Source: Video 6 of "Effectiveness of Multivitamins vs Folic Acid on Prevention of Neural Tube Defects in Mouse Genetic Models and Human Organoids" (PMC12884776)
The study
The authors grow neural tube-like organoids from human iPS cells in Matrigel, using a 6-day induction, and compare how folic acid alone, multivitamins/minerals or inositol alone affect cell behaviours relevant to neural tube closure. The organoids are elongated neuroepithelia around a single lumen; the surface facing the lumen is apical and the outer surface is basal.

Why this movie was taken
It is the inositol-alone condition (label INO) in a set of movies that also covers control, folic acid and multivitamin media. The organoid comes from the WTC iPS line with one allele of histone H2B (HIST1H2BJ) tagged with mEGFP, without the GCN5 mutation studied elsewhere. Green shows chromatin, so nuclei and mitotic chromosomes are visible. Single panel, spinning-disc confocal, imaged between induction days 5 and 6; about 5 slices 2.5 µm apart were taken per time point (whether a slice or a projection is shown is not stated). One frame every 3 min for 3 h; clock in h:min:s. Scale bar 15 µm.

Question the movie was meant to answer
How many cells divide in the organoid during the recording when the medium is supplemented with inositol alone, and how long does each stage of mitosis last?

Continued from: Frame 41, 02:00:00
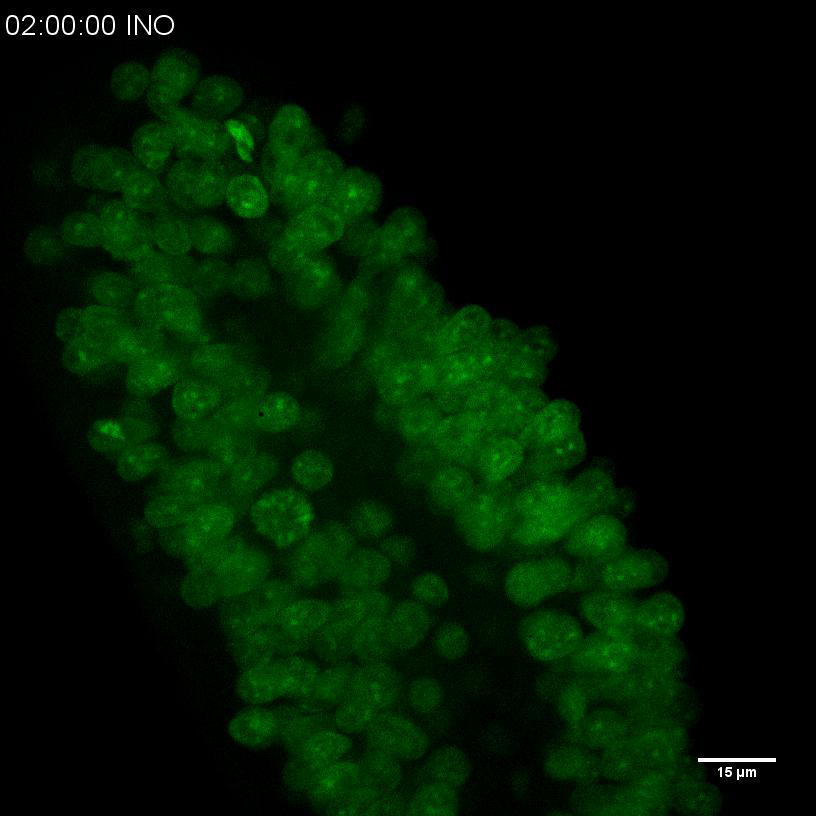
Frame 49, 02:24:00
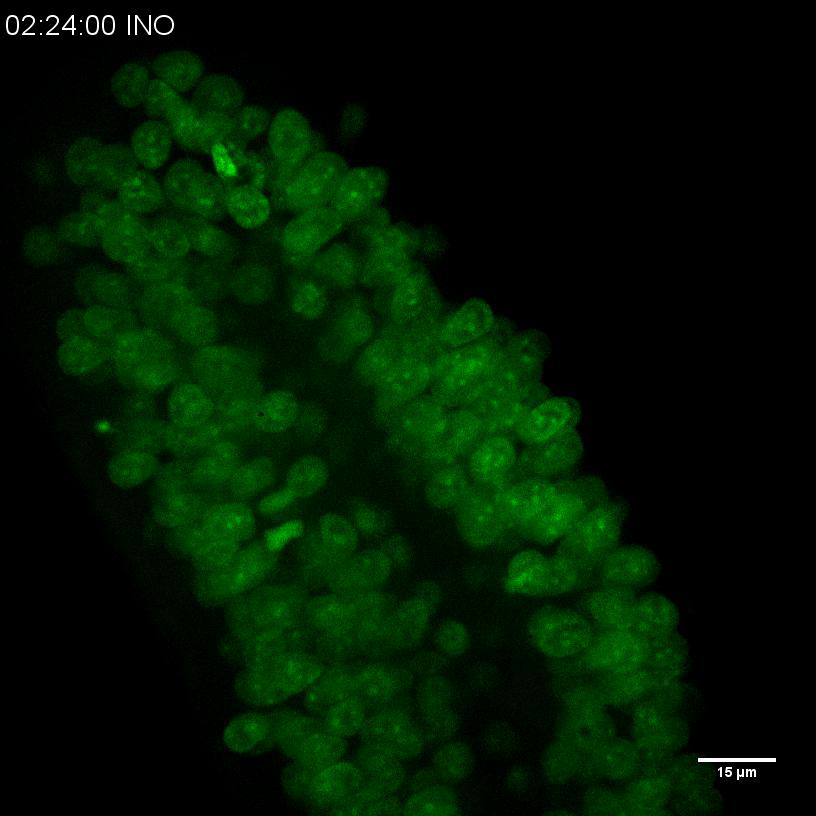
The rosette cell beside the lumen has satisfied its spindle checkpoint and divided. Its radiating arms stayed in place through 123 min. At 126 min the chromatin was a flattened oval of parallel strands, a tilting plate or the first step of separation; by 129 it had opened into an uneven ring with one dense side, and by 132 two sister sets were distinct, so anaphase began between 123 and 129 min. That is roughly 30-42 min after envelope breakdown, in line with the earlier divisions. The sisters reach only about 7-9 µm apart, against 11-13 before, and one is dimmer; the spindle is probably tilted in depth, as the face-on plate implied. Their smoother outlines now suggest early telophase.

Nearer the rounded end, another lumenal cell showed condensed chromosomes from 123 min, a spiky ring about 9 µm wide by 135-138, and now a compact body near 6 µm. This may be one sister set after anaphase, but no partner is visible.

The rounded-end clump, still undivided, has shifted about 5 µm deeper into the tissue and become a denser block with faint fragments beside it. The basal fragments have dwindled to one small bead at the tissue edge, through breakdown or focus.

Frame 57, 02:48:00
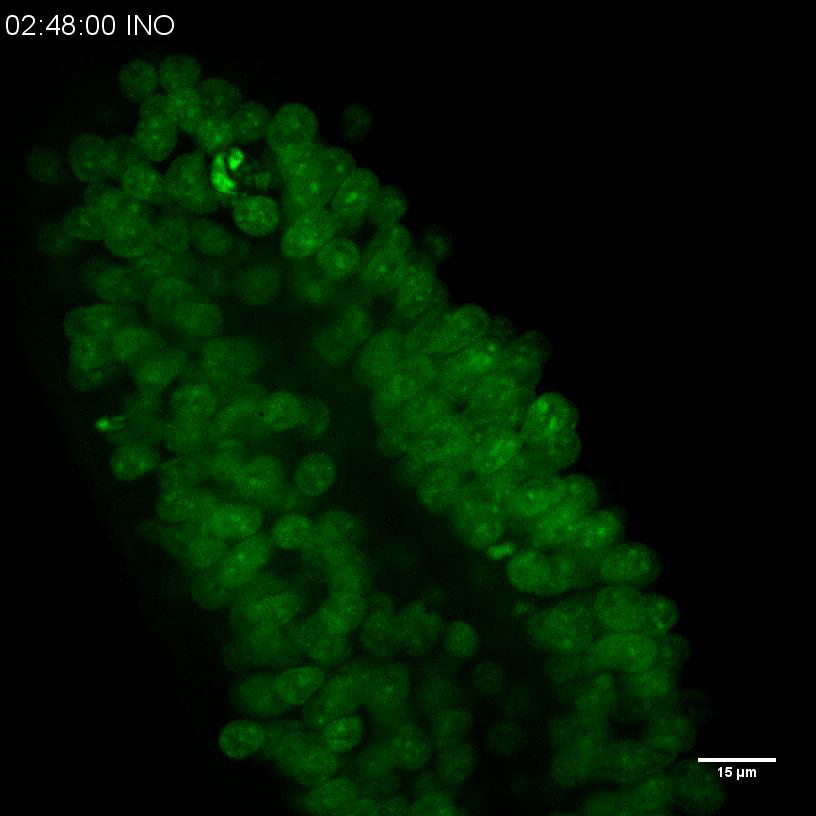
Mitosis continues along the lumen. A cell on the wall opposite the rosette cell has now separated its chromosomes. Its condensed chromatin lay against the lumen as a band from about 141-147 min, held through 156 and broadened at 159. At 162 min it was replaced by two sets about 7 µm apart, now 12 µm, centred on its former site, so anaphase began between 156 and 162 min. The bars part along the lumen, probably keeping both daughters in the wall. One is faint, suggesting a spindle tilted in depth.

The rosette cell's brighter daughter has swollen into a dim, rounded nucleus, as expected when chromatin decondenses inside a new envelope. Its sister is no longer distinguishable. The small body nearer the rounded end smoothed by 156 min, then dimmed, which fits telophase, but without a partner focus loss remains possible.

The rounded-end clump opened into dense, smooth crescents around dark spaces by 147-153 min and has kept that form. That resembles apoptotic chromatin collapse, further weakening mitotic arrest. The basal bead remains unshed.

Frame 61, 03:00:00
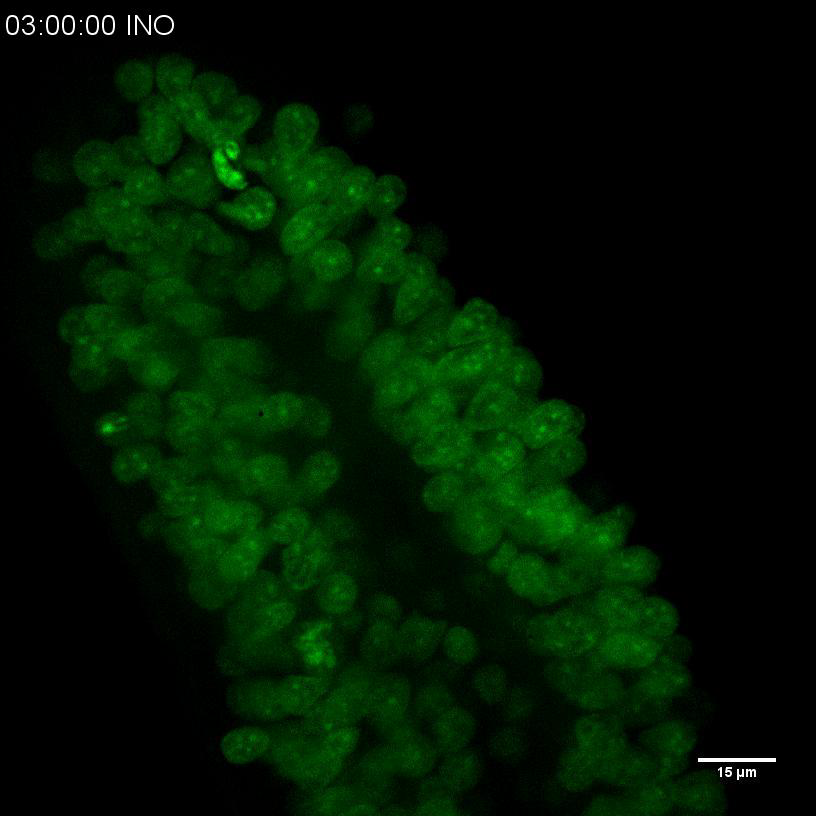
The tissue is still recruiting progenitors into mitosis as the recording ends. On the wall that holds the basal bead, a round nucleus about 10 µm across became granular by 174 min, then filled with coarse chromatin threads at 177 min (late prophase). By 180 min its smooth outline is gone and the chromosomes form a smaller, irregular clump, so its envelope probably broke down in those last minutes. A neighbour now shows thread-like chromatin, possibly early prophase.

The last cell to divide is rebuilding its nuclei: its brighter chromatin bar curved, then became a dim, lobed body 18-24 min after anaphase began, a little later than in the earlier divisions. Its sister is no longer traceable.

The rounded-end chromatin keeps its dense crescent with a small separate ring, supporting apoptosis; the basal bead remains unshed.

Overall, I could follow eight sister separations, with three or four more probable. Envelope breakdown to anaphase took roughly 24-42 min; visible decondensation mostly followed about 10-20 min after anaphase onset.

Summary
The organoid's wall is a pseudostratified neuroepithelium that grows by progenitors dividing next to the lumen, while most nuclei remain in interphase at staggered depths. At least four cells were already in mitosis at the start and entered anaphase by about 6, 12, 15 and 18 min. The second parted its chromosomes by about 2 µm/min, then slowed and began rebuilding nuclei by 24-27 min. A cell seen from prophase broke down its envelope at 30-33 min and probably divided at 57-60 min. Two cells on opposite sides of the lumen entered anaphase at 90-93 min, others at 123-129 and 156-162 min, and another lost its nuclear outline at 177-180 min. Most traceable sisters parted along the organoid's length, which probably keeps both daughters in the epithelium; three pairs parted across its long axis, and depth tilt hides whether those were planar. In other neuroepithelia, nuclei migrate apically to divide; here I saw mitoses at the lumen but did not follow a full migration. Two abnormal chromatin bodies, one basal and one near the rounded end, never divided and probably mark dying cells.

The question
The movie answers this partly. Eight cells visibly separated sister chromosomes (first seen apart at about 6-9, 12, 15, 18, 93, 93, 129-132 and 162 min). Another three or four probably did: one near the rounded end at 9-12 min, one at 57-60, one at about 141, and one known only from a daughter at 78-81 min. Several figures left focus, so eight is a minimum for the imaged volume.

Visible prophase lasted roughly 3-6 min. Envelope breakdown to anaphase took about 24-42 min in four cells, including the probable division at 57-60 min. Plate assembly took about 6-18 min in two cells, and metaphase about 18-21 min in three. Fast separation took 3-6 min, and visible decondensation mostly began 10-20 min after anaphase onset. Cytokinesis cannot be timed from chromatin. Any inositol effect needs the companion movies.

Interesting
1. One metaphase plate rocked obliquely, then settled nearly across the wall by 87-90 min before separating; the plate opposite also tilted, but its sisters parted across the long axis, one toward the lumen. Spindle orientation may be corrected late, and not always to planar. In human cerebral organoids, most apical progenitors cleave within 30° of perpendicular to the lumen, with fewer oblique or near-horizontal divisions [PMC5110243]. I am fairly confident of the turning, less of its purpose. Label spindle poles and apical junctions, then perturb LGN/NuMA or dynein.

2. The rounded-end chromatin persisted for 3 h, changing from a ragged clump to smooth crescents (about 147-153 min), and the basal fragments were never seen shed. Dead cells may be cleared slowly, perhaps after failed mitosis. Death is probable, its cause uncertain. Test with a live caspase reporter, a membrane label and longer recording.

3. The second division's daughters were still beside the lumen about 36 min after anaphase, and small round nuclei line it throughout. Basal return may be slow, or crowding may delay it. Confidence is low, since thin optical sections can make nuclei look small and hide movement in depth. Track nuclei in full 3D stacks with a FUCCI cell-cycle reporter.

